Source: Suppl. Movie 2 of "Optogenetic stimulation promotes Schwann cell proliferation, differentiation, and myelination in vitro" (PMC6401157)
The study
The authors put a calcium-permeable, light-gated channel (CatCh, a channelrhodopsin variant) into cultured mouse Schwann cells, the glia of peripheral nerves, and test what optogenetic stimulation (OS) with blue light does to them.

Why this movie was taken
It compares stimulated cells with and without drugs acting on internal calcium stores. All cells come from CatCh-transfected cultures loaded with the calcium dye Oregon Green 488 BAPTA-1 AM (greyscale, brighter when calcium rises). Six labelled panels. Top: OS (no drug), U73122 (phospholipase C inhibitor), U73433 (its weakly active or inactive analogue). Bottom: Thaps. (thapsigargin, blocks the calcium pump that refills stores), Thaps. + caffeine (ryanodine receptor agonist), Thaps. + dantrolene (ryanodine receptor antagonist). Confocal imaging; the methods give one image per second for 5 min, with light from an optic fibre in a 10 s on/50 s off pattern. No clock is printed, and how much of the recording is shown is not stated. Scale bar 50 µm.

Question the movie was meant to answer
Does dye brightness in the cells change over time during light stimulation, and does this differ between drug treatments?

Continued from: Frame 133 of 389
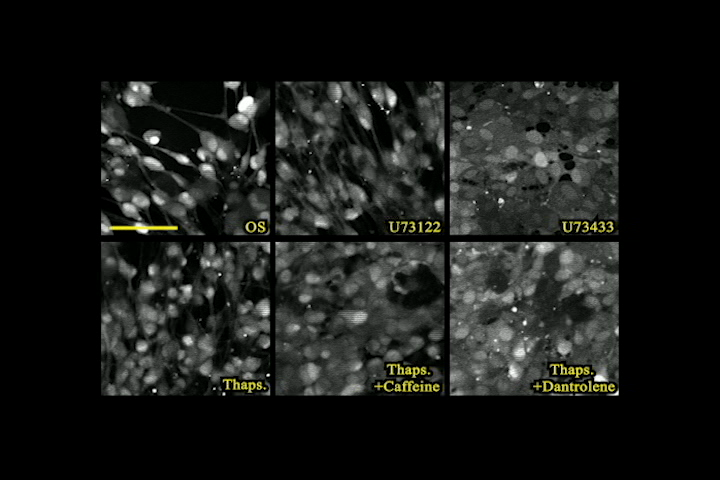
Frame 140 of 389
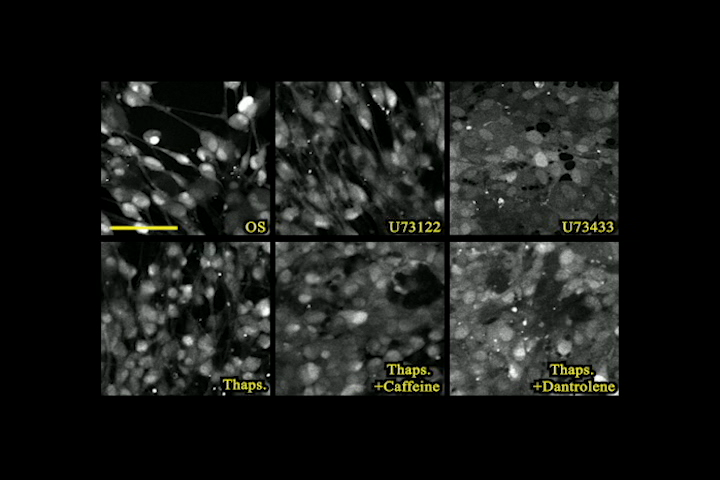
One cell in the thapsigargin + caffeine culture and one at the edge of the thapsigargin culture continue their calcium rises. Both become evenly bright once the mixed image passes and then step up again, the edge cell to about a third above its start and the oval cell to over half above its own. With store pumps blocked, entry through CatCh or store-operated channels that outpaces membrane extrusion would fit. Caffeine need not be the cause, since the cell without it behaves similarly and drained stores leave ryanodine receptors little to release. In CatCh-expressing astrocytes, thapsigargin raised calcium slowly even without light (PMC4169180), so a drug effect independent of stimulation is possible too.

In the U73433 culture, the spindle-shaped cell holds its raised level. The dantrolene pair dims slightly after its rise. The OS responders keep declining, the rounded soma and spindle-shaped cell faster than the bipolar one, so extrusion and reuptake appear to be winning across that group. U73122 cells stay level. The images repeat the first pass.

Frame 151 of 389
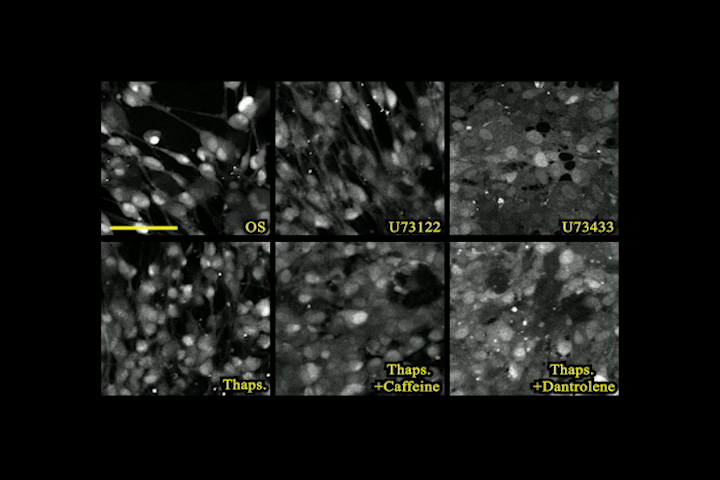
One elongated cell near the margin of the U73433 culture has raised its calcium. It is level until late in the interval, then stands out along its whole length in a single image, about 60% up, while adjacent cells stay level, so nothing spreads from it. CatCh entry or store release could produce such a step, as could spontaneous activity. It is a different cell from the spindle-shaped one, which is still elevated and beginning to dim. Both appear as in the first pass, so neither is a new response.

In the OS culture the decline has gone far: the rounded soma across the gap and the spindle-shaped cell have lost most of their rise, and the bipolar responder about half. The caffeine-treated oval cell climbs once more and then dims, while the thapsigargin edge cell slips only slightly. A second dantrolene site, near the dark gaps, brightens step by step, as if entry there slightly outpaces extrusion. The U73122 culture shows no clear rise.

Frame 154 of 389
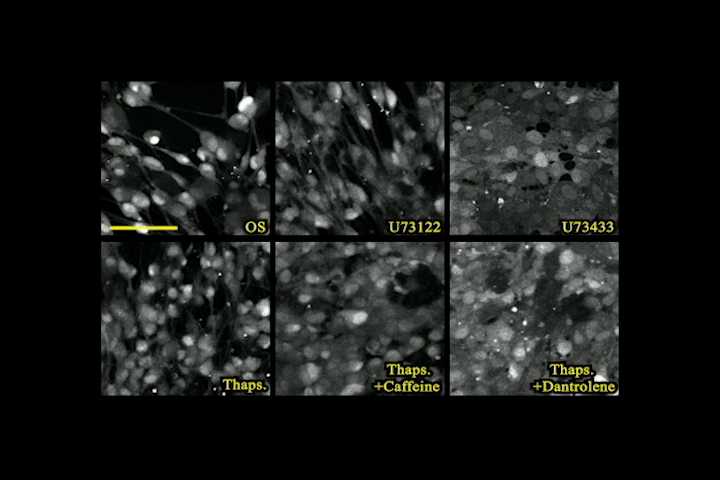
No cell in any of the six cultures changes over these three frames, because they show one acquired image being held. The elongated U73433 cell keeps the level it had just reached, but this cannot be read as sustained calcium or delayed clearance. The same holds for the OS responders, which stay partway down their decline, the bipolar cell still about half raised and the rounded soma closer to its start. The stillness likewise says nothing about balance between entry and pumping, about dye saturation, or about the drugs.

The image does give a fair last view of the pass. Calcium is still raised in the spindle-shaped and elongated U73433 cells, the caffeine-treated oval cell, the thapsigargin edge cell and several dantrolene cells, while the OS group has mostly recovered and no U73122 cell stands out.

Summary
Schwann cells keep cytosolic calcium low by extrusion and store uptake. Blue light should open CatCh, admit calcium and perhaps recruit store release. The movie has no clock, and frames 1–79 hold only 13 acquired images of each culture, which then repeat exactly to frame 389. All later events are replays. In the OS culture a bipolar cell rises near frame 13, a spindle-shaped neighbour and a rounded soma across the gap at 20–26, and a cluster soma by 31–37. The group then declines slowly, with most of the rise lost by 79 except in the bipolar cell, which keeps about half. In U73433 one cell jumps at 20 and clears by 50, a spindle-shaped cell rises near 43 and stays up, and an elongated cell rises near 73. U73122 shows only one brief, local rise at 20. Thapsigargin-treated cultures also respond in single cells: a caffeine-treated oval cell rises at 13–20 and again at 56–67, an edge cell at 56–61, and two dantrolene cells at 50.

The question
Yes for change over time; only suggestively for drugs. OS is the one culture that rises as a group: its mean brightness gains about 15% by frame 31 and returns by 79. Counting soma-sized spots that gain more than 25%, OS has about 7 of 30–40, U73122 0–1 of 40–51, U73433 4–6 of 53–65, thapsigargin 1–2 of 57–68, caffeine 9 of 52–70 and dantrolene about 5 of 62–81. In the companion movie, whose OS panel shows the same field, the panels labelled Ctrl, Onlystim and Transf. give 1–3 of 37–50, so a few rises occur without combined CatCh and light. Low U73122 activity and a larger OS response fit a role for phospholipase C and stores. However, U73433 sits near those controls, so U73122 cannot be credited against its analogue, and U73122's specificity is itself uncertain (PMC1888687). Thapsigargin reduces the group response without silencing cells. There is one field per condition, density and loading differ, and light timing is not marked; the dye's own blue excitation probably also opens CatCh. Traces from many cells and fields are needed.

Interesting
First, OS onsets cluster within about four images, then fall together. A light pulse acting on uneven CatCh, or calcium or ATP signals passing between linked cells, could do this. Confidence is high in the pattern, low in the cause. Timed light with a gap-junction blocker or an ATP-degrading enzyme would test it.

Second, thapsigargin does not stop single-cell rises, and the caffeine-treated oval cell rises twice. CatCh entry, store-operated entry or spontaneous activity could explain this; in CatCh-expressing astrocytes, thapsigargin slowly raised calcium without light (PMC4169180). Confidence is high in the rises, low in the cause. Removing external calcium and adding a dark thapsigargin control would separate these.

Third, a small dantrolene cell and a pale oval U73433 cell start bright and fade from the first images, with no tissue drift to explain it. They may be clearing calcium raised before the recording, though focus or dye loss could mimic this. Confidence is moderate in the fading, low in the cause. A longer baseline and a calcium-insensitive dye would help.

